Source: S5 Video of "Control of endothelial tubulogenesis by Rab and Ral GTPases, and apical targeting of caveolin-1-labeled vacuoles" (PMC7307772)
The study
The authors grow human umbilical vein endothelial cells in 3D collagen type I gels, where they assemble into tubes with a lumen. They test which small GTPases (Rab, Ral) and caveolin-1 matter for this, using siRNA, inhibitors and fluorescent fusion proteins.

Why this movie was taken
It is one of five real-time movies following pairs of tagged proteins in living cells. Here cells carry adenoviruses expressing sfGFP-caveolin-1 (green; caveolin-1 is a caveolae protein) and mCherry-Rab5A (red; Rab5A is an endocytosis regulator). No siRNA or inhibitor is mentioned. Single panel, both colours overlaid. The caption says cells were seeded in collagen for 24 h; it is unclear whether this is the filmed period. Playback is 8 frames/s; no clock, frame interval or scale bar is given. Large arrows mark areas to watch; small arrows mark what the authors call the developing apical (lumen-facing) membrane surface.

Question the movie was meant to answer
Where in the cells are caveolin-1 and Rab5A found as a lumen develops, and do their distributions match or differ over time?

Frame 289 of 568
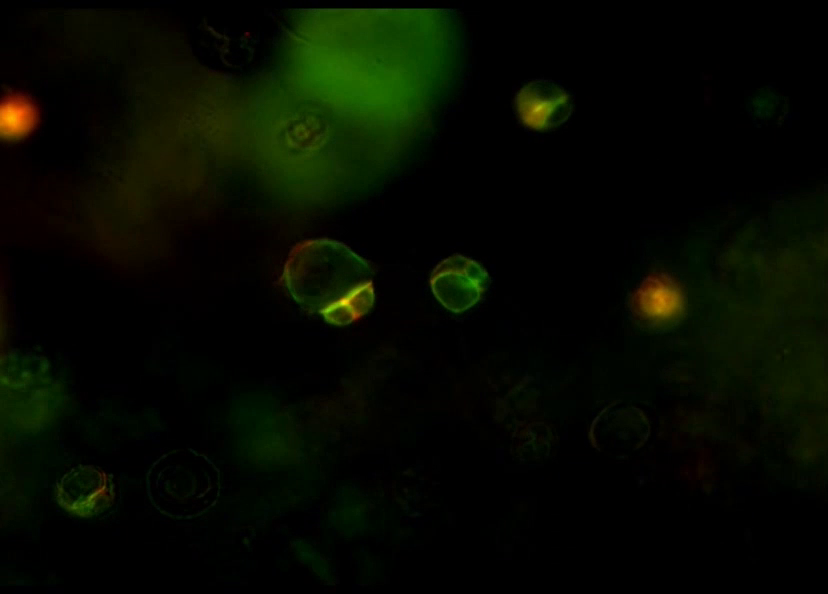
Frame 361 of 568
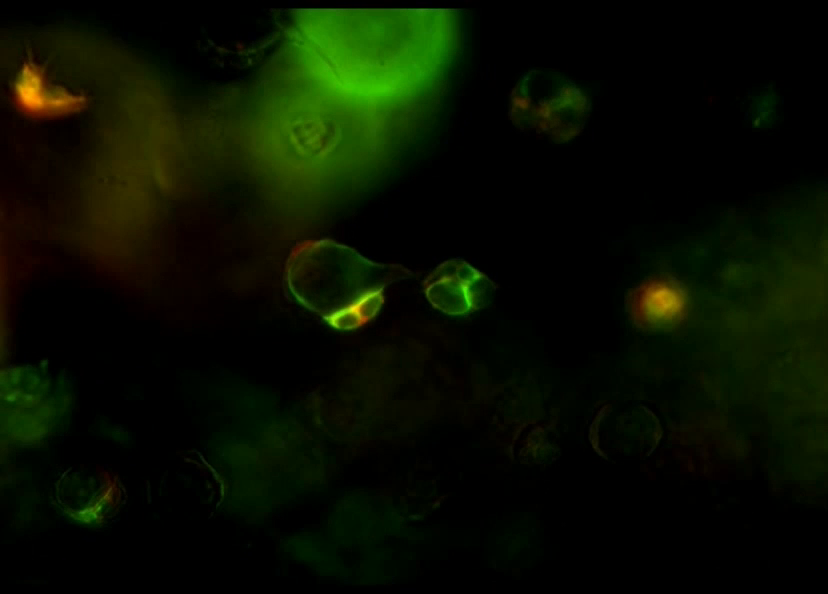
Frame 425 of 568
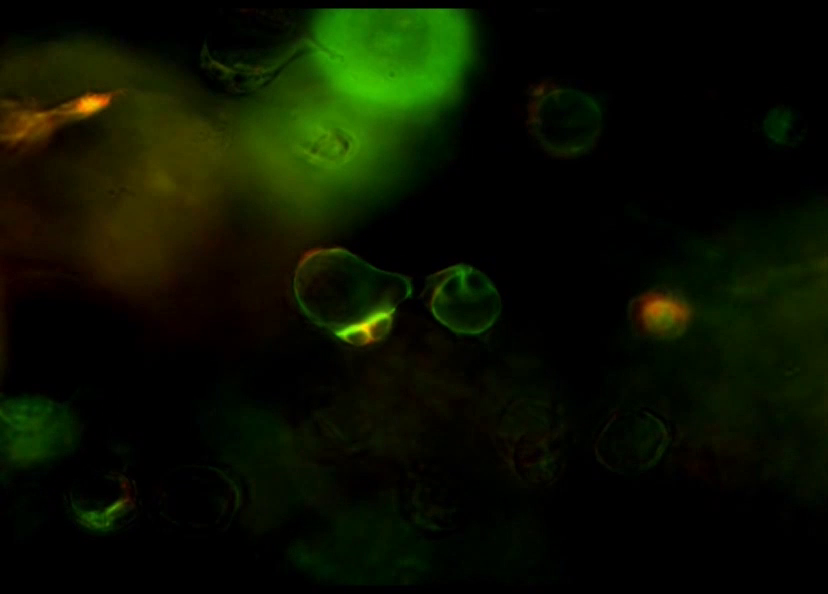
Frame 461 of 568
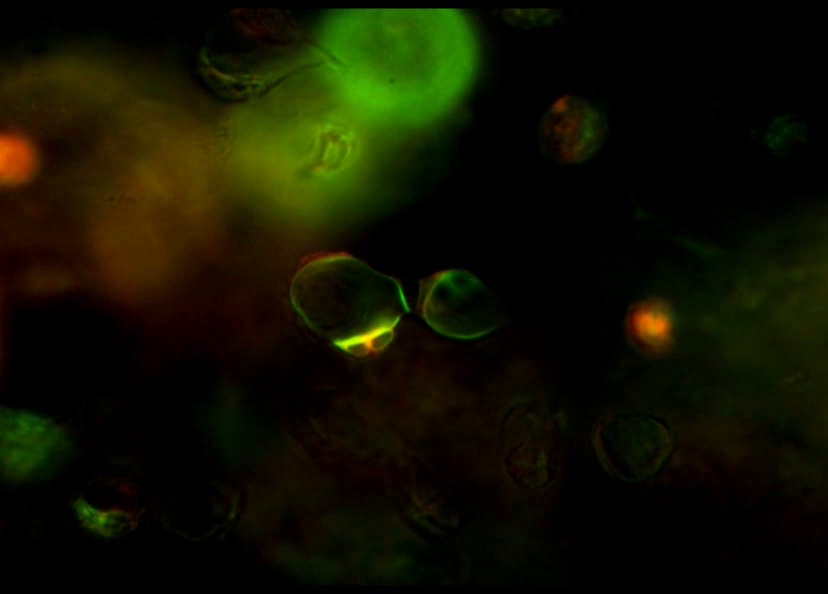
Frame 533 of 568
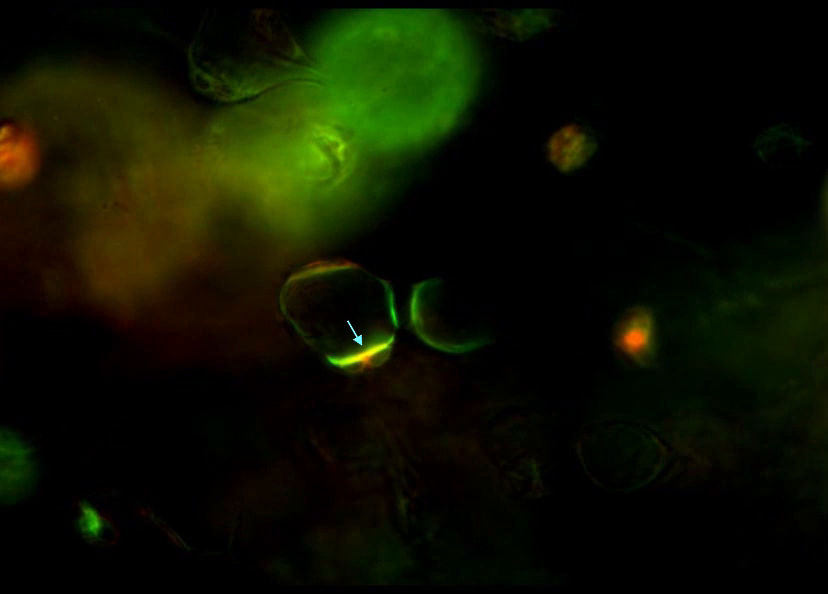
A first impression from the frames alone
The pair looks like a two-cell cyst with mirrored polarity, so the cavity may lie between the cells. Seen: at one pole a crescent has Rab5A outside and caveolin-1 toward the cavity. At the opposite pole the lower cell has a line carrying caveolin-1 and Rab5A toward the cavity, with Rab5A-rich material beneath. Thin, mainly caveolin-1 walls join the poles. From about frame 98 the cavity sits directly between the crescent and the lower cell. Inference: two cells could be facing one shared lumen, rather than the upper cell inflating a private vacuole, which is how the notes read it for most of the movie. The authors' apical arrow on the lower wall fits this. The alternative is an intracellular cavity pressed against a neighbour.

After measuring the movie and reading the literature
Two cells cap one cavity; sharing unproven
In one pair of blood-vessel cells, two neighbours end up as roughly mirror-image caps on one fluid-filled cavity, but the movie cannot show whether the cavity is open to both cells or is one cell's swollen internal compartment pressed against its neighbour.

The test that would decide this, two membrane colours with a confocal stack, cannot be run on the movie, and the one substitute available, a search for an opening event, found none (0 of 1 pair). The reader's idea of a shared lumen is therefore neither shown nor excluded.

The arrangement itself is largely real. Two round cells touch at the start of S5. A dark pocket appears at their contact by about frames 31-40 and is the main cavity by about frame 98. Later a thin crescent lies at one pole and a flattened lower cell at the other. At the crescent, Rab5A lies 1-3 pixels outside caveolin-1 in 6 of 6 frames from 100 to 245; later it is mostly judged by eye. At the lower line Rab5A is deeper in 15 of 18 frames, but by about a pixel or less, and reversed in three. The mirror is firm at the top and weak at the bottom. The left wall is only slightly greener than red.

A single line cannot count membranes here. In S4 a red cell and a green cell each have a cavity, and the wall between them appears as one peak with nearly coincident red and green maxima. Membranes of both cells are expected there, though the red cell carries some green of its own. The upper cell's free underside in S5 is also very dim, so the same membrane over the bright cap could be hidden.

Sister movies show what can happen in this assay. The S4 wall goes between frames 324 and 332, possibly helped by a focus change; an S1 wall opens at about 289-298. In S3 one dim cell inflates its own cavity while bright neighbours flatten onto it. These are single events. In S5 the lower line persists to the end, against sharing.

My inference is that the cavity starts in the upper cell (about 80%). By the end, private and shared are equally likely; opening between the cells from the outset is about 14%.

The paper does not assign the cavity in the passages read, but its Figs 9 and 10 show lumens with two nuclei on the rim and similar layering. Related papers describe multicellular lumens, and both routes are established alternatives. A two-cell lumen would be ordinary here; what is new is one pair followed in time and the demonstration that its cavity cannot be assigned.

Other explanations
Ownership at the end (these three sum to 100%):
1. Still the upper cell's private vacuole, about 50%. For: pocket beside the upper cell; its tail and tip stick out past the cap between about 315 and 430 with a very dim underside, so an upper-cell membrane over the bright cap could go unseen; no opening event. Against: mirrored caps, authors' apical arrow, wall loss in S1 and S4.
2. Began in the upper cell, later shared, about 36%. For: S1 and S4 sequences. Against: no opening seen in S5.
3. Opened between the cells from the start, about 14%. For: first dark zone is at the contact, and no separate upper-cell line is resolved against the lower cell. Against: upper-cell edge seems to wrap the pocket; cavities in S1, S3 and S4 begin in individual cells.
May add to any: overlap in depth. The images look widefield, and green haze extends into the cavity in frames 289-461.
Colour misregistration: cannot make the 1-3 px upper offset and the opposite-direction lower offset together, but could make the sub-pixel lower offset by itself.

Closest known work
Nearest: PMC7307772 (source, opened): same assay and labels; confocal figures show lumens rimmed by two nuclei with the same inner and subapical layering. What is left: following one pair in time, and showing that these movies cannot assign the cavity to a cell.
PMC5598984 (opened, passages): same type of assay, Src at vacuoles then apical membrane, multicellular lumens with subapical acetylated tubulin; fixed images and other markers.
PMC4728208 (opened, passages): real-time movies of endothelial cells moving together into multicellular tubes with defined lumens; not these two labels.
PMC3899873 (opened, passages): model that sets out both routes, vacuolation with exocytosis and cell-cell separation; no such pair imaged.
PMC4610218 (search listing only, not opened): zebrafish cell hollowing versus cord hollowing.

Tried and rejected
Counting membranes from line width: rejected, because the S4 two-cell wall is also a single peak, and S5 widths failed in several frames. Outline solidity after frame 316: mask contaminated by background. S1 frame 276 and S5 free-wall profiles: not used for width comparison, because the window was off-centre or several features overlap. Green shoulder at frame 400 as a second membrane: not accepted, since frame 398 is a blend and nearby frames show diffuse haze. Whole-frame differences as evidence of opening: they are spread over many frames and mark image shifts.

